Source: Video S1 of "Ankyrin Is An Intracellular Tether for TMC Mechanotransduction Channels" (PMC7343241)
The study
The authors test what the ion channel protein TMC-1 and candidate partner proteins do in touch-sensitive neurons and body wall muscles of the nematode Caenorhabditis elegans.

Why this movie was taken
To test whether body wall muscles respond to mechanical stimuli. A day 2 adult, wild type for tmc-1, expresses GCaMP3 (brighter when calcium rises) and tagRFP-T (calcium-independent reference) in its muscles. It is held in a microfluidic imaging channel 50 µm wide; a pair of 500 µm PDMS membranes presses the body once, at 30 psi for 1 s, 10 s after recording starts. The two side-by-side views should be the same worm in the green and red channels, through a beamsplitter; which side is which is not stated. Widefield, 20x, 100 ms exposure, about 8 frames per second, recorded for 20 s after the stimulus. No clock or scale bar is printed.

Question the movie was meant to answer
Does calcium in the body wall muscles change around the time of the touch, and if so when, where and for how long?

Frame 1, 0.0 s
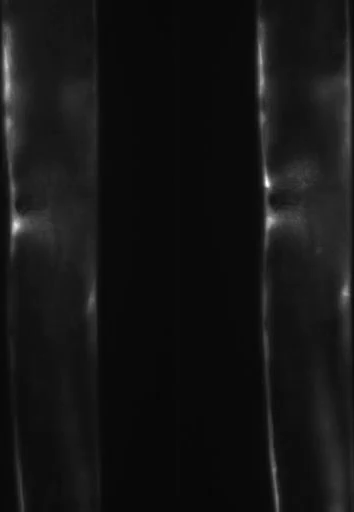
The body wall muscles of this adult worm lie just beneath the skin in four lengthwise bands, two dorsal and two ventral. Motor neurons normally excite them with acetylcholine and relax them with GABA. From other work, depolarization opens the voltage-gated calcium channel EGL-19, and the calcium that enters, with release from internal stores, drives contraction. Touch could raise muscle calcium through channels in the muscle itself, or indirectly through touch neurons and motor circuits; a wild-type recording alone cannot separate these routes.

The worm is at rest in the channel, before the press due at about 10 s, and its muscle bands show as thin bright lines along both body edges. The dark gap flanked by inward-fanning fibres is probably the vulva with its vulval muscles, which would make that edge ventral. Both flanking fans are clear in one copy, but only one is bright in the other. The latter is therefore my guess for the GCaMP3 view, with tagRFP-T marking muscle more evenly. In that view the ventral band is bright on one side of the vulva and dim on the other, perhaps reflecting uneven resting calcium, though expression and focus also contribute. One frame sets only the baseline; a calcium response would have to raise GCaMP3 without a matching tagRFP-T rise.

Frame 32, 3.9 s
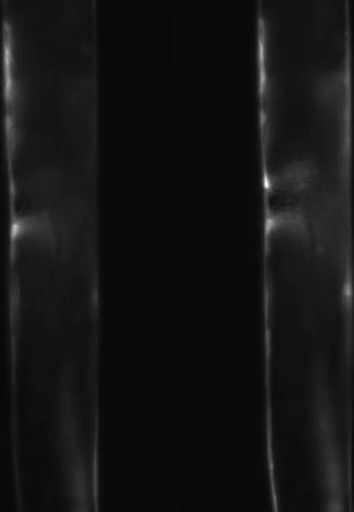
The muscles are already changing calcium on their own, about 6 s before the press is due. On the side of the vulva where the ventral band started dim, activity trades between dorsal and ventral muscle. Farthest from the vulva, ventral GCaMP3 fades while the dorsal band opposite brightens from about 1 s. Closer to the vulva the pattern reverses: a dorsal patch fades as the ventral band begins to rise from about 3 s. On the vulva's other side, a dorsal patch also dims, while the ventral band stays bright.

The bright vulval muscle pulses too, peaking near 1.5 and 3.7 s without a matching tagRFP-T pulse. These are probably twitches; in freely moving worms such twitches are timed with locomotion (PMC5142809).

The other view keeps the patches and the ventral band nearly steady, so movement or focus is unlikely to explain most of the change, and its assignment to tagRFP-T gains support.

This alternation is probably locomotor drive: in freely crawling worms, motor neurons excite muscle on one side while GABA neurons relax the other. The confined body barely bends, so calcium shows the pattern better than posture. Any touch response must therefore stand out from this shifting baseline.

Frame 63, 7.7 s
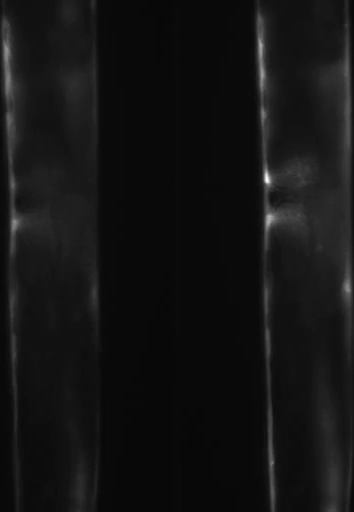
Muscle activity is now travelling along the body, which strengthens the case for locomotor drive. Ventral GCaMP3 beside the vulva climbs to a peak near 5–6 s and then eases, while the rise comes later and weaker toward the dim far end. The dorsal band there holds until about 5 s, then fades, so the far end loses its dorsal phase as the ventral wave arrives. On the vulva's other side, the bright ventral band weakens while dorsal muscle regains calcium, most clearly after 7 s. The tagRFP-T view changes much less, although the worm shifts slightly.

In crawling worms, such waves probably arise as neighbouring motor neurons are recruited in turn, with GABA helping relax the opposing muscle. Confinement may slow the wave. Its direction would reveal forward or backward drive, but neither head nor tail is in view.

The vulval muscle that is active in GCaMP3 gives one more twitch-like pulse near 6 s, about two seconds after the last, then falls quiet while its tagRFP-T stays bright. Its rhythm therefore runs faster than the body wall wave. All of this precedes the press, so a later change in these muscles may simply continue the ongoing activity.

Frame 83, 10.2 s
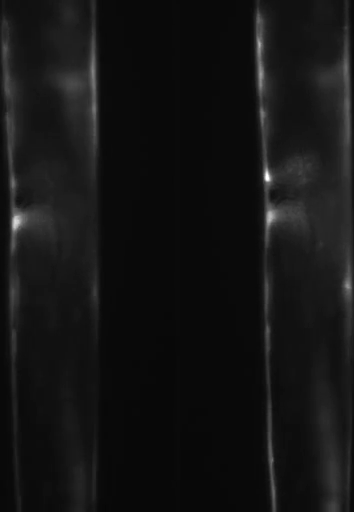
Muscle on the originally bright side of the vulva has switched from ventral to dorsal activity, and most of this switch precedes the press. Dorsal GCaMP3 climbs from about 8 s and spreads toward the vulva by 9.8 s, while the ventral band opposite fades. The spread runs the same way as the earlier ventral wave, as expected if one locomotor pattern is travelling along the body. Past the vulva the dorsal patch stays low and flat, and the ventral band there dips, then recovers slightly after 9 s.

The vulval muscle that had fallen quiet regains calcium from about 9.6 s and brightens by more than half by 10.2 s; its partner stays dim. tagRFP-T barely changes in either fan, so focus is a poor explanation. The rise has the steepness of this muscle's earlier twitches, and in other work vulval muscles twitch in phase with locomotion through ventral motor neuron input (PMC5142809). The last step falls near the expected press, but the rise began earlier and no body indentation is visible yet. I would not call it a touch response.

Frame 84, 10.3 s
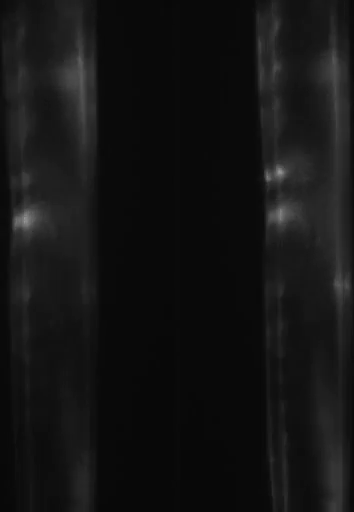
The press has arrived: both body walls are driven inward within about one frame, all along the visible stretch. Each band appears twice, at its old edge and at a fainter inner position, in both views. Most likely a single exposure caught the muscles before and after the membranes moved, so their dimming here is not a calcium fall. If so, the body narrowed by about a third.

From other work, attachments through the thin epidermis bind muscle to cuticle, so this squeeze probably strains muscle directly. Touch neurons lie in the same body wall and would be deformed too, so the route to any response stays open.

No calcium response can be read yet. The pre-press GCaMP3 pattern persists, with dorsal muscle and one vulval fan bright, and GCaMP3 probably needs longer to report new calcium. The vulval rise at 10.2 s preceded visible indentation, supporting its reading as spontaneous.

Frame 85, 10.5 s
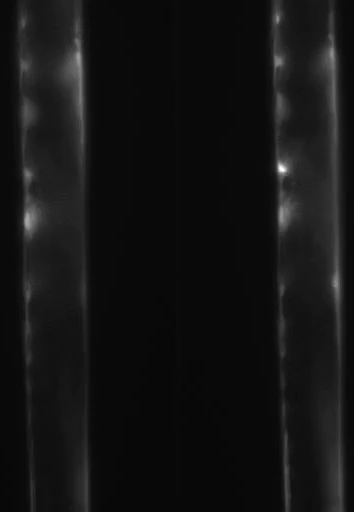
The membranes now hold the body squeezed, and the muscles show deformation but no clear calcium response. Each band has become a single sharp line at the inner of its two earlier positions, which supports the mixed-exposure reading, and the body stays about a third narrower. It also lengthens: ventral and dorsal landmarks lie about 6–7% farther apart along the body, and the attachments of the two vulval muscles nearly 20% farther apart. The fluid-filled body probably keeps its volume by extending, so body wall muscle is stretched along its fibres and the vulva is pulled open lengthwise.

On the vulva's originally bright side, the ventral muscle now shows separate inward bulges, and the vulval fan that was dim in GCaMP3 brightens slightly. In tagRFP-T that fan also becomes compact and very bright. The squeeze has probably folded or gathered muscle and shifted its focus, raising both signals without calcium. The pre-press GCaMP3 pattern otherwise persists, with dorsal muscle and the other vulval fan still bright.

Only about 0.2 s has passed, so calcium entry could be starting before GCaMP3 reports it; an absent response cannot be concluded yet.

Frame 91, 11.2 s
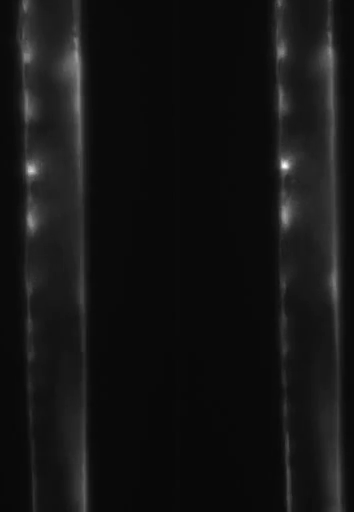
Muscle calcium is rising across much of the visible body while the press is held. GCaMP3 relative to tagRFP-T is now about a quarter higher than just before the press and above any level of the preceding ten seconds. The body keeps its squeezed shape and tagRFP-T stays nearly flat over this second, so deformation alone is a poor explanation.

Dorsal muscle gains along the whole visible stretch, including the patch and the stretch beyond the vulva, where calcium had been flat until the press; the pre-press wave therefore does not account for it. On the originally bright side, the ventral band stops fading and brightens. Ventral muscle on the initially dim side does not rise yet, so the response is broad but not uniform.

The vulval muscle that had stayed quiet climbs steadily from about 10.6 s, while its previously active partner decays as it did after earlier twitches. In other work, vulval muscles are among the first cells to respond to acute stretch (PMC12633729).

Dorsal and ventral muscle rising together on one side breaks the earlier alternation. Direct stretch of muscle could do this, but so could motor circuits: harsh touch makes wild-type worms briefly co-activate both sides (PMC7986531). The onset within half a second fits either.

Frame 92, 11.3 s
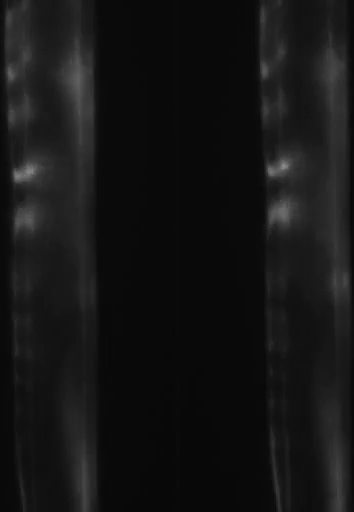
The membranes let go about 1 s after pressing, and the body springs back to roughly its resting width within about one frame. Each muscle band again appears at two positions, now the squeezed one and a new outer one, in both views. As at the press, one exposure probably spans the movement, so the dimming and smearing of the bands and vulval fans should not be read as calcium falling.

So fast a recoil along the whole visible stretch is probably passive, driven by the elastic cuticle and internal fluid pressure rather than muscle relaxation. Release is also a second stimulus: in other work, touch receptor neurons carry currents at both the onset and the end of a press, so a later rise could follow either.

Both vulval fans stay bright in both views, and dorsal muscle still outshines most of the ventral band in GCaMP3. No new calcium response can be read until the body settles.

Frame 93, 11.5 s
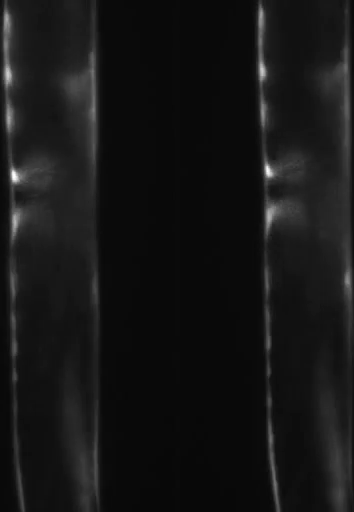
The body has recovered its resting width, and its muscles carry clearly more calcium than before the press. Each body wall band is again one sharp line at the outer of its two positions, supporting the mixed-exposure reading, and the vulval muscles reopen from compact blocks into fans anchored at the ventral wall. This quick recovery suggests largely elastic deformation. The vulval attachments stay slightly farther apart than before the press, so the vulva has not fully closed.

With the geometry restored, GCaMP3 can be compared fairly with its pre-press level. It is about 30% higher over the visible body, while tagRFP-T is almost unchanged. The ventral band on the originally bright side has about doubled, far-end dorsal and ventral muscle have at least doubled, and the vulval muscle that was quiet before the press glows strongly. Dorsal muscle on the originally bright side only keeps the level it had already reached.

The rise has thus outlasted the squeeze on both sides of the body, although slow indicator decay could prolong it. Its breadth, across opposed muscles that had been alternating, makes it the first change that the pre-press rhythm does not readily explain. Whether press, release or touch neurons drove it stays open.

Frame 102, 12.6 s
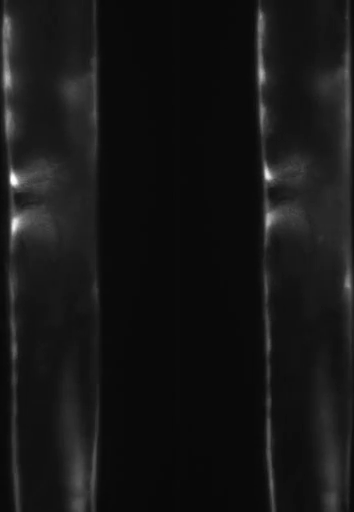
Vulval muscle and far-end ventral muscle are still gaining calcium after release, while the rest of the body wall holds or begins to lose what it gained. GCaMP3 climbs from about 11.5 s in the vulval muscle on the initially dim side, and its partner strengthens again after about 12.0 s. Neither shows a matching tagRFP-T rise, and body width stays steady, so calcium probably is rising. The vulval attachments stay slightly farther apart than before the press, but the slit changes little over this second and no egg emerges.

On the originally bright side, dorsal GCaMP3 fades steadily, while the ventral band opposite keeps its raised level. Dorsal muscle opposite and just beyond the vulva also fades. Far-end dorsal muscle stays bright as far-end ventral muscle rises, so both sides are active together there.

Locomotor drive may be re-emerging in the dorsal fade, but signal over the whole visible stretch remains about a third above its pre-press level. In the vulval muscles, stretch, gap-junction coupling and motor neuron input remain possible; the staggered rise after release need not reflect direct mechanical activation.

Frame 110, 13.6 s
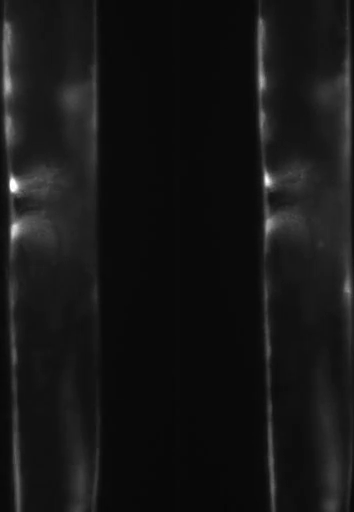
The vulval muscles and the ventral body wall keep their raised calcium about two seconds after release, so this response has outlasted the squeeze well beyond the mechanical recoil. The vulval muscle on the initially dim side mostly holds its GCaMP3 level. Its partner's attachment becomes more compact and brighter, but tagRFP-T sharpens there too, so contraction or focus may explain part of that gain. No egg emerges.

The vulva, ventral patches and dorsal landmarks slide together, gradually, a few micrometres toward the initially dim end. This is whole-body displacement rather than local contraction. It could be active crawling or slow passive settling. In crawling worms, bending waves travel opposite to movement; the pre-press wave also ran toward this end, so active propulsion would imply a reversed drive, which touch commonly evokes. No reversed wave is clear yet.

At the far end, dorsal GCaMP3 fades while the ventral band strengthens by more than a third, with steady tagRFP-T there, so alternation is returning. The dorsal part of the press-timed rise is therefore waning, while its ventral part persists, and signal over the whole visible body stays about 30% above its pre-press level.

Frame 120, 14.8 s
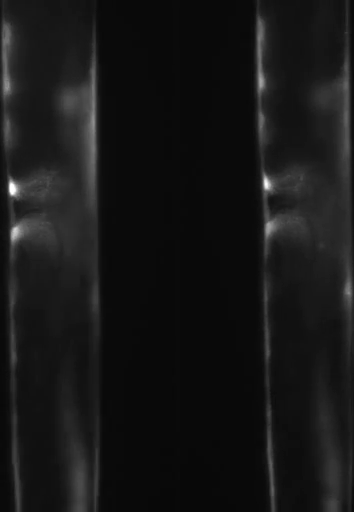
Dorsal body wall muscle is starting another active phase, first on the originally bright side and within half a second along most of the visible stretch. GCaMP3 on that side rises from about 14.2 s and steeply by 14.8 s, with no matching tagRFP-T rise. The ventral band opposite dims, though tagRFP-T also falls slightly, so focus may add to that part.

The onset comes about three seconds after release and six to seven seconds after this muscle's previous rise. That spacing fits a locomotor cycle resuming near its pre-press pace, yet this phase differs from the earlier one: before the press the dorsal rise stayed on one side of the vulva, whereas now dorsal muscle opposite the vulva and at the far end brightens too. A touch-driven increase in motor drive could widen it, and the fast spread gives no firm evidence of reversal.

The vulval muscles stay bright with little change and no egg emerges, while the body creeps slightly farther toward the initially dim end.

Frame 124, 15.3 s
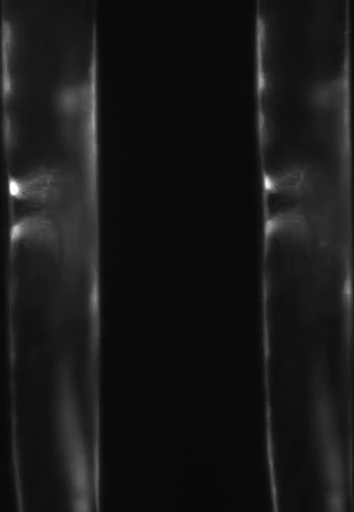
Dorsal muscle activation has spread past the vulva, so most of the visible stretch is now in a dorsal-active, ventral-quiet phase. GCaMP3 in the dorsal patch just beyond the vulva climbs steadily from 14.9 s, then brightens along the band, while its tagRFP-T counterpart is already bright and barely changes. Deeper dorsal muscle at the far end also gains GCaMP3 with a much smaller tagRFP-T change. The ventral band opposite fades in GCaMP3 but stays visible in tagRFP-T, as expected if GABA neurons are relaxing it.

The dorsal patch lights after the muscle on the originally bright side, matching the pre-press wave direction. However, the far end was already rising, so this is not a clean travelling front. The far-end ventral wall edges dorsally in both views, perhaps a slight dorsal bend.

The vulval muscles remain bright. About four seconds after release the opposed pattern looks like locomotor drive, but it is a stronger drive than before: GCaMP3 relative to tagRFP-T over the visible body is now about 60% above its pre-press level, beyond the whole range of the baseline.

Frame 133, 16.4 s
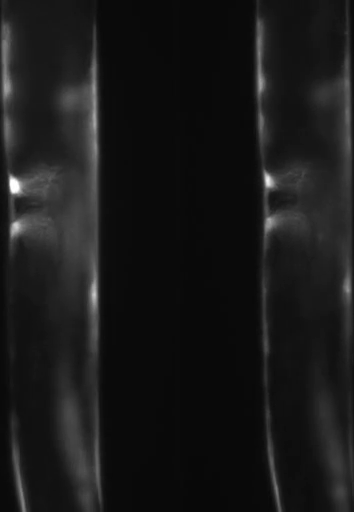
Ventral muscle is joining dorsal muscle, so opposed bands on both sides of the vulva are now gaining calcium together. Far-end ventral GCaMP3 rises from about 15.7 s, starting farthest from the vulva and moving toward it, and doubles by 16.4 s. The ventral band on the originally bright side brightens over the same second. tagRFP-T gains only about a tenth in either place. The ventral band between the far end and the vulva stays dim. Far-end dorsal muscle keeps its signal while this stretch curves slightly further dorsally.

Strict alternation is therefore breaking down about five seconds after release. In other work, harsh touch makes wild-type worms briefly activate dorsal and ventral muscle together (PMC7986531); a late version of that, or calcium slow to clear, could underlie the overlap. A ventral phase appearing first at the far end also raises the possibility of a reversed wave. However, the vulva and dorsal patch slip back a micrometre or two toward the originally bright end, opposite to the movement such a wave should drive. The slip may be passive.

The dorsal patch beyond the vulva brightens further, with little tagRFP-T change. The vulval muscles remain bright and no egg emerges.

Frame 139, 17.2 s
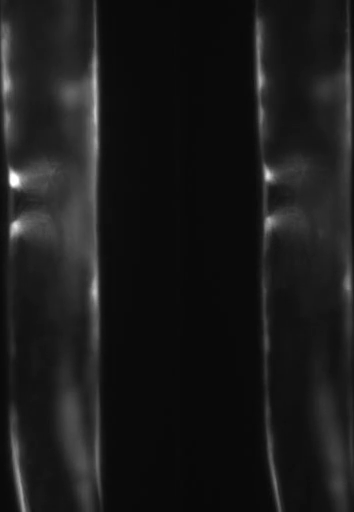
The vulval muscles now contract visibly as calcium keeps rising in nearly all the muscle in view. The attachment of the muscle that was quiet before the press moves three to four micrometres away from its partner in both views, while the partner stays put, so the gap between them widens by about 15%. Vulval muscles pull the vulva open when they shorten, so this is probably a partial opening under strong drive. The moving fan softens in tagRFP-T. No egg emerges.

Far-end ventral GCaMP3 gains about another half while tagRFP-T there hardly changes, and its front moves toward the vulva. Because the muscle on the far side of the vulva does not slide with the moving attachment, whole-body slip cannot explain that advance, which favours a wave toward the vulva. Dorsal GCaMP3 on the originally bright side climbs by about a quarter and also rises opposite the vulva, with smaller tagRFP-T gains. The dorsal patch beyond the vulva holds its high level.

Nearly six seconds after release, signal over the visible body is about twice its pre-press level. Motor drive reaching both sides at once is a likely cause; a purely alternating rhythm would not raise the total this much.

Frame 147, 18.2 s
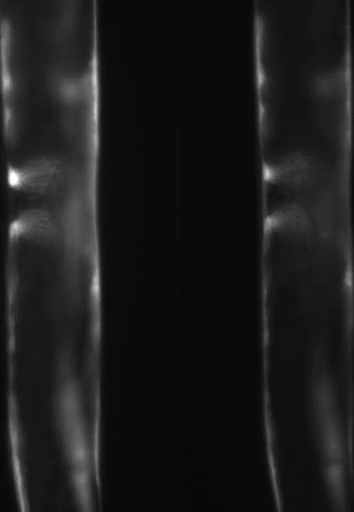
The ventral muscle between the far end and the vulva is now switching on, filling in the stretch that had stayed dim. Its GCaMP3 rises from about 17.3 s and is clear by 17.7 s, while tagRFP-T there barely changes, so this is probably calcium rather than focus. Because far-end ventral muscle became active first, the order favours a wave running toward the vulva, opposite to the pre-press wave.

The new stretch lights almost together, however, and the body slips about another micrometre toward the originally bright end, against the movement such a wave should drive. Dorsal muscle opposite not only stays active but gains further at the far end, so dorsal and ventral bands are now bright together on both sides of the vulva. Weak GABA relaxation or indicator decay could blur a rhythm, but this is broad co-activation rather than a brief overlap at one place.

The vulval attachments stay widely separated, about a fifth farther apart than before the press, and no egg emerges. Nearly seven seconds after release, GCaMP3 relative to tagRFP-T over the visible body is more than twice its pre-press level. So late a rise is more easily explained by touch-altered motor drive than by direct muscle activation, though the frames report neither.

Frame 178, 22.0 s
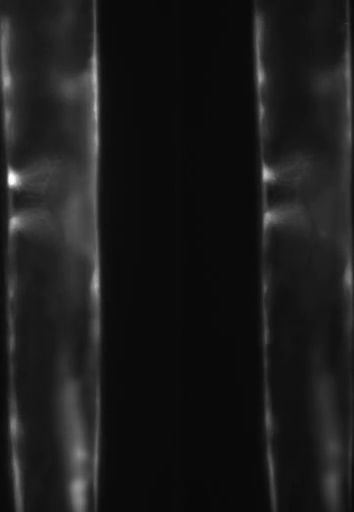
Muscle calcium reaches its highest level of the recording in this interval, near 19 s, and then starts to ease. At that peak GCaMP3 relative to tagRFP-T is about 2.2 times its pre-press level over the visible body, in dorsal and ventral bands on both sides of the vulva. By 22 s it has slipped only slightly. This is a broad, delayed plateau lasting several seconds, unlike the regional waves before the press, and no new wave passes while it lasts. Sustained motor drive to both sides, or calcium that clears slowly from muscle, could hold it up.

The vulval attachments draw a few micrometres closer together, in both views, mostly because the one on the initially dim side moves toward its partner. Contraction of these muscles pulls the vulva open, so the narrowing is probably partial relaxation. The shifting fan softens in both views, so its dimming cannot by itself be called a calcium fall. No egg emerges.

At the far end, ventral signal weakens and deeper dorsal signal becomes more compact after rising to about 19 s. tagRFP-T follows the ventral loss as that stretch straightens slightly, so posture and focus explain part of it.

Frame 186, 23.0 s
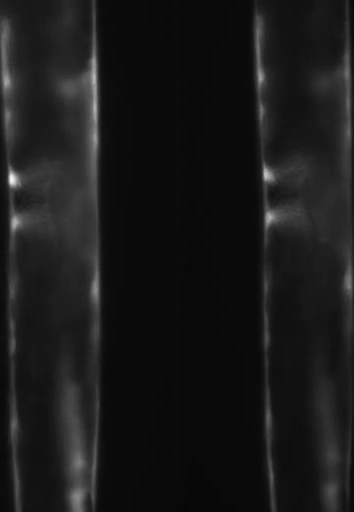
The broad calcium plateau is now breaking down, with the fastest loss around and beyond the vulva. The diffuse GCaMP3 glow opposite the vulva, probably from muscle lying out of focus, fades by about a quarter over this second, as does dorsal muscle beside it, and the sharper dorsal patch beyond dims by about a fifth. tagRFP-T changes little in either, so calcium decline explains this better than focus. Far-end ventral muscle loses about a quarter of its signal with slightly rising tagRFP-T, and deep far-end dorsal muscle fades too, although tagRFP-T also falls a little there.

Dorsal and ventral muscle are losing calcium together, as they had risen together, so this is not the next step of an alternating cycle. Excitatory drive is probably easing, with slow calcium clearance and indicator decay stretching out the fall. Dorsal muscle on the originally bright side is the exception and stays bright.

The vulval muscle that was quiet before the press begins to lose GCaMP3, while its tagRFP-T stays steady. The one on the initially dim side becomes compact again at its attachment in both views, pointing to movement or refocusing. No egg emerges. Nearly twelve seconds after release, the response is waning over most of the visible muscle.

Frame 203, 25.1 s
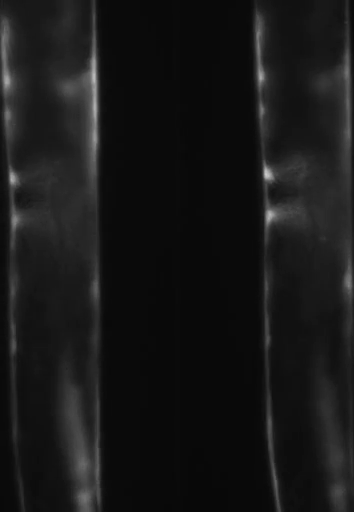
The vulval muscles are now losing calcium clearly, ending the raised state that began around the press. GCaMP3 falls gradually in both, most plainly at the brighter attachment on the originally bright side, while tagRFP-T stays bright in both fans. Unlike the earlier softening, focus cannot easily explain this. Excitatory drive is probably easing, with calcium clearance and slow indicator decay setting the pace. The gap between them changes little and no egg emerges.

Dorsal muscle opposite and just beyond the vulva continues its decline, but the dorsal band on the originally bright side stays bright, so it outlasts its neighbours. At the far end, the body curves a few micrometres dorsally again, mainly after 24.4 s. Ventral GCaMP3 there drops by about half while tagRFP-T holds or rises slightly, so ventral muscle is losing calcium, and far-end dorsal muscle fades more slowly.

Nearly fourteen seconds after release, the broad response has fallen to roughly half of its peak rise. Body wall and vulval muscle decline over the same few seconds, which suggests a shared loss of drive, although common clearance kinetics could give the same timing.

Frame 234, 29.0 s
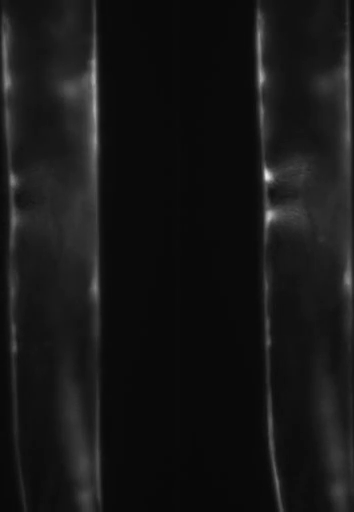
Dorsal muscle opposite the vulva has started another active phase, against a body-wide decline that otherwise continues. Diffuse GCaMP3 from deeper muscle returns by about 25.8 s and peaks near 27.1 s, then fades by 29.0 s. The sharper dorsal patch just beyond it brightens by 26.4–27.1 s and then eases a little. tagRFP-T changes little in either place, so calcium probably rises. Because dorsal muscle on the originally bright side was already active, the order fits the pre-press wave direction, although no clean front is visible.

Ventral GCaMP3 on the originally bright side falls as the dorsal phase builds, while its tagRFP-T rises slightly, so opposed muscles are again changing in opposite directions. Deep dorsal muscle at the far end loses GCaMP3 while its tagRFP-T nearly holds, so calcium is probably falling there.

The vulval muscles continue to lose GCaMP3 while their tagRFP-T fibres stay bright, and no egg emerges. Their calcium is thus winding down separately from the dorsal rise. Coming more than fourteen seconds after release and confined to one region, that rise looks like the alternating locomotor rhythm returning as the broad response subsides.

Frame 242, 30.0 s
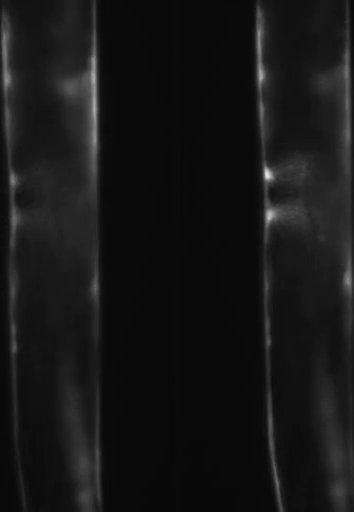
Dorsal muscle opposite and just beyond the vulva is coming off its latest active phase. Its diffuse GCaMP3 glow continues to fade gradually over this second, and the sharper dorsal patch beyond it dims too, while the tagRFP-T patch stays nearly unchanged and the body barely moves. Calcium is therefore probably falling as excitatory drive eases, at a pace blurred by clearance and indicator decay. Dorsal muscle on the originally bright side remains active. Ventral muscle shows no clear opposing rise, so the next alternation has not visibly begun.

The vulval muscles stay at low GCaMP3 with bright tagRFP-T, and no egg emerges.

Nearly nineteen seconds after release, signal over the visible muscle has come most of the way down but is still about a quarter above its level just before the press, held up mainly by dorsal muscle. Local rises and falls like those before the press are again the main activity. The broad rise between them began while the body was squeezed and exceeded anything in the baseline, though a single press cannot show whether touch caused its large late phase, or whether muscle or motor circuits sensed the touch.

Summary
Body wall muscles in opposed dorsal and ventral bands take up calcium when motor neurons excite them, and vulval muscles run inward from the ventral wall. Before the press, GCaMP3 activity alternated between bands, one vulval muscle twitched about every two seconds until 6 s, and by 8–10 s dorsal muscle had taken over on the initially bright side of the vulva. tagRFP-T changed much less.

From 10.3 to 11.3 s the membranes narrowed the body by about a third and lengthened it, then it recoiled within about a frame. Calcium rose while the press was held, in dorsal muscle along the visible stretch, in ventral muscle on one side and in the vulval muscle that had been quiet. The other vulval muscle, active before the press, rose from about 11.5 s. Dorsal muscle then faded by 14 s. A larger rise began near 14.3 s in dorsal muscle, was joined by far-end ventral muscle from 15.7 s and by ventral muscle nearer the vulva at 17.3 s, and peaked near 19 s. The vulval attachments moved apart during the squeeze and again at 17 s, without egg release. Most muscle lost calcium from about 22 s.

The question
Yes: body wall calcium rises around the touch. GCaMP3 relative to tagRFP-T over the visible body varied by about 15% in the ten seconds before the press. It rose by about a quarter during the press, was about 30% up just after release, stayed up to 14 s, then climbed to about 2.2 times its pre-press level near 19 s. It was still about a quarter above that level at 30 s. The rise reached dorsal and ventral bands on both sides of the vulva, though at different times, and tagRFP-T barely followed. The early part starts within half a second of the press. The late part begins three seconds after release, so its link to touch is less certain. In the paper's companion recording, presumably the tmc-1 mutant, signal away from the vulva rose by only about a seventh, while vulval muscle still brightened strongly. One worm each, without a sham press, cannot prove touch as the cause or show whether muscle itself senses it.

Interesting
Dorsal and ventral muscle, alternating before the press, became active together and stayed so for several seconds. Harsh touch briefly co-activates both sides in wild-type worms (PMC7986531), but this lasted longer. Motor circuits may have been driven hard, or muscle made more excitable by the stretch. I am confident of the co-activation and unsure of its cause. Repeated and sham presses, silenced motor neurons and a faster indicator would help.

The response came in two phases, a modest rise during the squeeze and a larger one after it. The first could be stretch-gated entry and the second motor drive. My confidence in this split is moderate. Muscle-only rescue of tmc-1 and touch-neuron mutants would test it.

The vulval muscles held high calcium for over ten seconds and spread their attachments by about a fifth, yet laid no egg. Harsh touch is known to inhibit egg laying (PMC8369342), or no egg may have been in place. My confidence is low. Imaging the uterus and the egg-laying neurons together would help.

